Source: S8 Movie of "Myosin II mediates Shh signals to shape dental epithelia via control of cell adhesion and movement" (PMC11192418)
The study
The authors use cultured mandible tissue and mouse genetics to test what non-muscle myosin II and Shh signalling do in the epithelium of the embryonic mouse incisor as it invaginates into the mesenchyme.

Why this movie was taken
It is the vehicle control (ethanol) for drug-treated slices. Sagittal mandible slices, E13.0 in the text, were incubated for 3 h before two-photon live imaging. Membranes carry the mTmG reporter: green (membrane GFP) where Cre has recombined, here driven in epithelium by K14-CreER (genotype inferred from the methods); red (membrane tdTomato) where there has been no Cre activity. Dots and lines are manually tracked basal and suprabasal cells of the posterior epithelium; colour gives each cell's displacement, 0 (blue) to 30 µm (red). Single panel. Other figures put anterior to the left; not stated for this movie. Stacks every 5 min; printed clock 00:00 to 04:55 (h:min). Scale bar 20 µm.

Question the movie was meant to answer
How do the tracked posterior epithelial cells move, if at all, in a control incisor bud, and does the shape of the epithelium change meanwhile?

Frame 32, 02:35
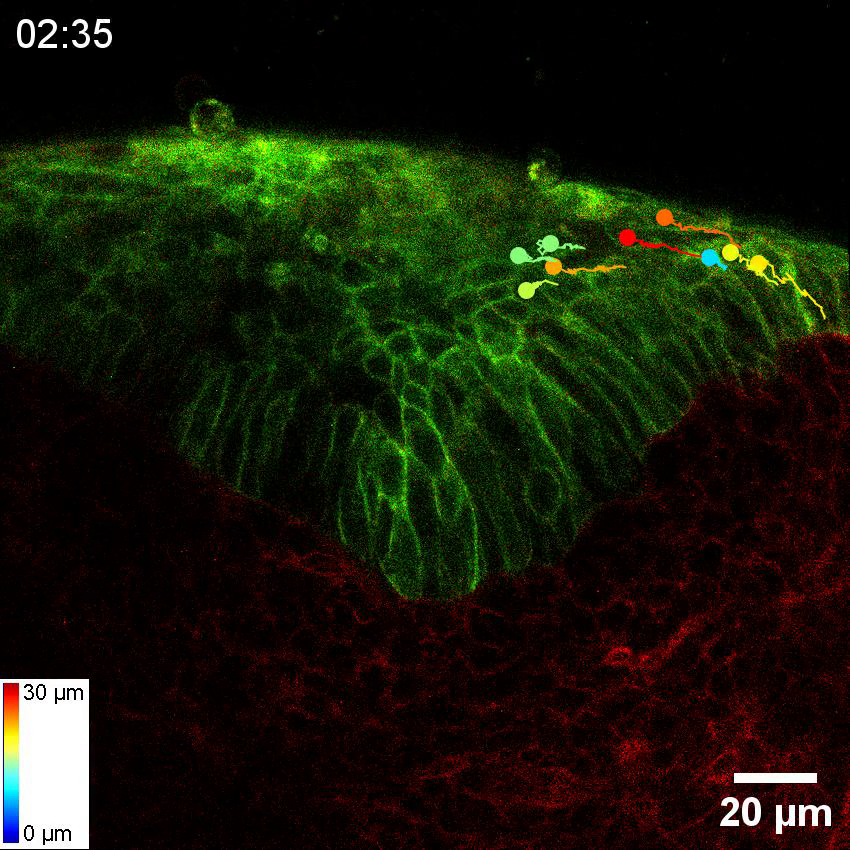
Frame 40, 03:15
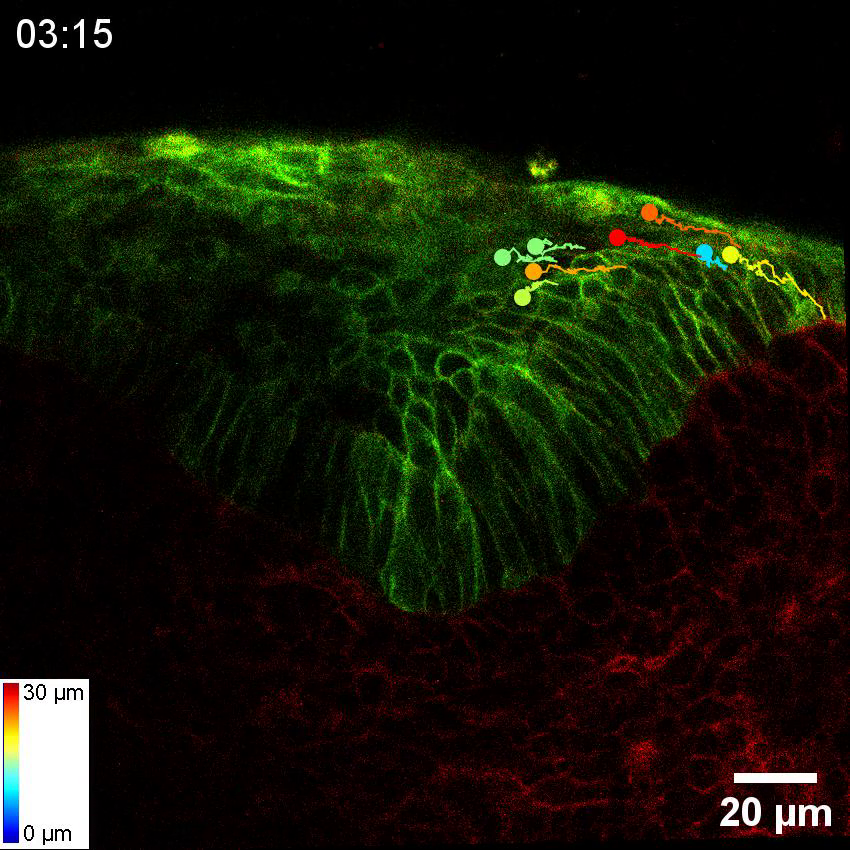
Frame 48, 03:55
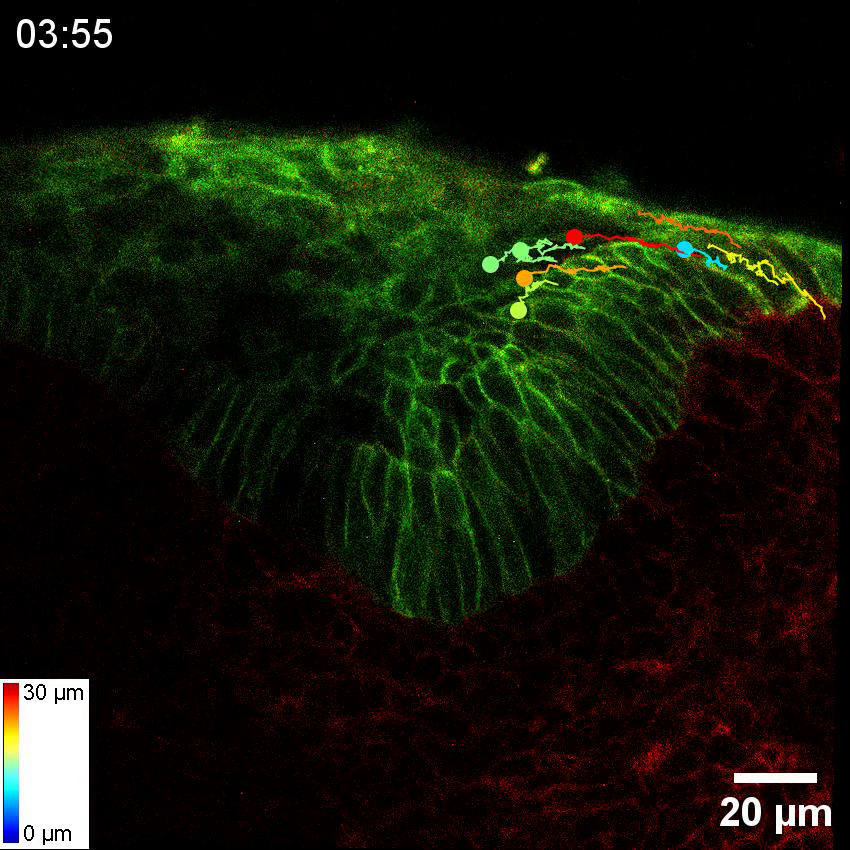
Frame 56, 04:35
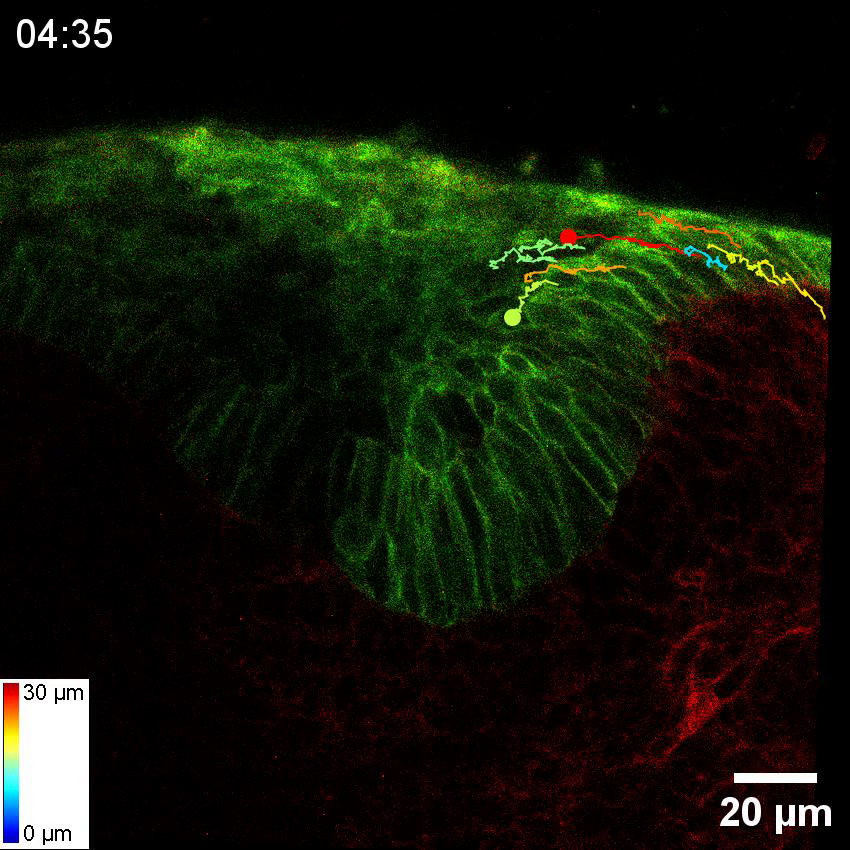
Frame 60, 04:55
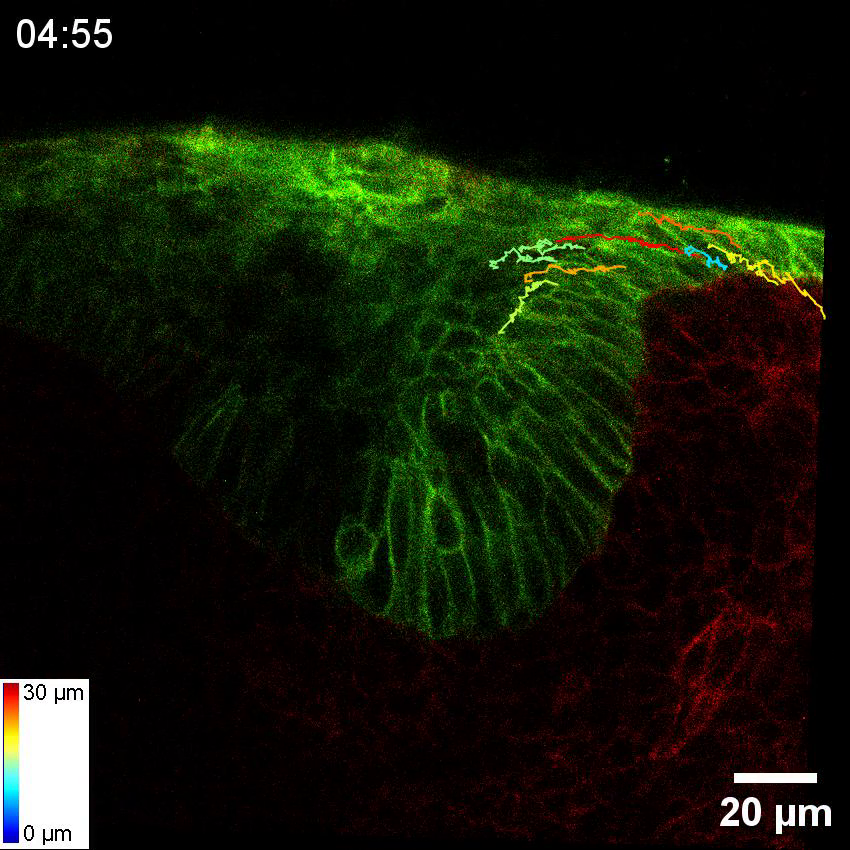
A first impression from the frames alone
The posterior half of the bud turns as a swirl rather than simply flowing inward. Seen in frames: the posterior shoulder interface rises, the upper tracked cells move toward the bud centre, the lowest front cell turns from inward to downward, and the lower posterior flank bulges outward while the upper flank moves inward. Rise at the rear, inward motion at the top, descent near the core and outward motion at the lower flank all have the same sense of rotation. The anterior interface stays almost where it began. Inference: separate notes on cell flow, shoulder thinning and flank pivoting may describe one rotational tissue flow that converts a wedge into a rounded, asymmetric bud. Uneven track speeds and neighbour slippage show that it is not purely rigid rotation. A tilting slice or changing plane could mimic part of it.

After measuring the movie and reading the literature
Rear of tooth bud turns while invaginating
In two of two control mouse incisor buds the rear tissue turned as its cells moved inward, which fits the known infolding of tooth buds with a stronger rear side, and an opposite turn at the front was seen in only one of the two.

Two tests the claim needs could not be run: 3D flow, and a check for changing optical plane. Both require the z-stacks.

Within the plane, the described movements are real. The posterior shoulder rises about 32 µm between frames 1 and 60, mostly after frame 25 (rescaled). Upper tracked cells move up to 25 µm inward. The single lowest front cell turns downward after frame 33. The lower posterior interface moves outward while the upper moves inward, though the outline is ragged.

These movements share a counter-clockwise sense. I found that some dots were mislinked in checks. After relinking by colour from a check and refitting by hand, seven tracks give about 18 degrees over frames 1-29, and eight give about 5 degrees over frames 29-41, with shear and area change. So the turning begins before frame 25 and is not rigid. Masked optical flow gives 8 degrees for posterior epithelium and 7 for adjacent mesenchyme over frames 25-60. It reads only about half of cell motion, and an unmasked version gave the opposite sign.

Whole-slice turning is unlikely to explain this. The alignment described in the Methods applied a clockwise turn late in the movie. Deep mesenchyme averages little rotation, although its right half turns nearly 3 degrees.

'Swirl rather than inward flow' is a false choice: inward flow with central sinking produces rotation on a flank. Peripheral rise with central descent is vertical telescoping, and lifting, inward-leaning shoulders belong to canopy contraction; both were shown in molars. Here the anterior tissue turns 4-5 degrees clockwise, as a two-sided fold predicts. But that counter-turn is clear in only 1 of 2 controls and 2 of 6 movies, so I do not claim it generally.

Posterior turning above 10 degrees occurs in 2 of 2 controls and 0 of 2 inhibited slices. Rescues are 8.1 and 10.2 degrees. After subtracting deep-tissue rotation, one rescue (3.9) falls below cyclopamine (6.9), so dependence on Shh or myosin is not established by this measure.

The source reports posterior-biased convergence, narrowing, deepening and a later posterior turn. Figs 5, 7 and S6 show them; rotation is not measured in the material read. Later incisor asymmetry is attributed elsewhere to unequal proliferation. What remains new is a rotational measurement in one organ, from two control slices. Mechanism is inferred. Registered control z-stacks following both flanks would settle whether posterior rotation exceeds that of ordinary folding.

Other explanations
(a) Slice tilt or whole-slice turning, 0.08. For: alignment applied a 2-3 deg clockwise turn after frame 45; deep tissue under the posterior half also turns about 2.7 deg. Against: deep mesenchyme averages 0.3 deg for frames 25-60; a 32 µm rise is too large for that angle.
(b) Optical-plane change as main cause, 0.10, and a likely contributor. For: most dots vanish before the end; the signal falls; the paper says cells are displaced in z. Against: basal rows look continuous, frames 24-60; tracks move with the interface. Not testable without z.
(c) A distinct posterior rotation, or an early start of the incisor's posterior turn, 0.12. For: rotation exceeds shear in posterior epithelium (ratio 2.25); adjacent mesenchyme takes part; no anterior counter-turn in S6, the other control. Against: convergence plus sinking alone gives curl on a flank; anterior counter-turn in this movie.

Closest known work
Nearest: PMC7217937 (Li 2020, opened, passages): peripheral cells move up and centripetally, central neighbours down, in salivary gland and molar. Same movement cycle; differs in organ, earlier stage, no posterior bias in the passages read.
PMC4784948 (Panousopoulou and Green 2016, opened, passages): shoulders brought together, inward-leaning shoulder cells, suprabasal intercalation, one shoulder lifting first (buccal at E12.5). Same flank lift with unequal timing; molar, frontal view.
PMC13762384 (opened, passages): incisor epithelial rotation attributed to faster labial proliferation; no hour-scale cell flow in the passages read.
PMC13682700 (opened, passages): incisor asymmetry from asymmetric Shh and proliferation; no rotational flow in the passages read.
PMC11192418: source.
Left as new: only a measured posterior rotation, with adjacent mesenchyme, in the incisor bud (2 of 2 control slices for the epithelial side band; the mesenchyme box measured in this movie only).

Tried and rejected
Flow with overlays in gave a clockwise posterior rotation and was rejected because static drawn tracks pin it; masked flow (three settings) still under-reads. Several tracks were mislinked in checks and were relinked by colour. A check's scale and anterior outline were rejected. Rigid slice turning was tested by deep-mesenchyme registration and border tilt. Not run: 3D flow, plane-change test, repeated slices per condition.

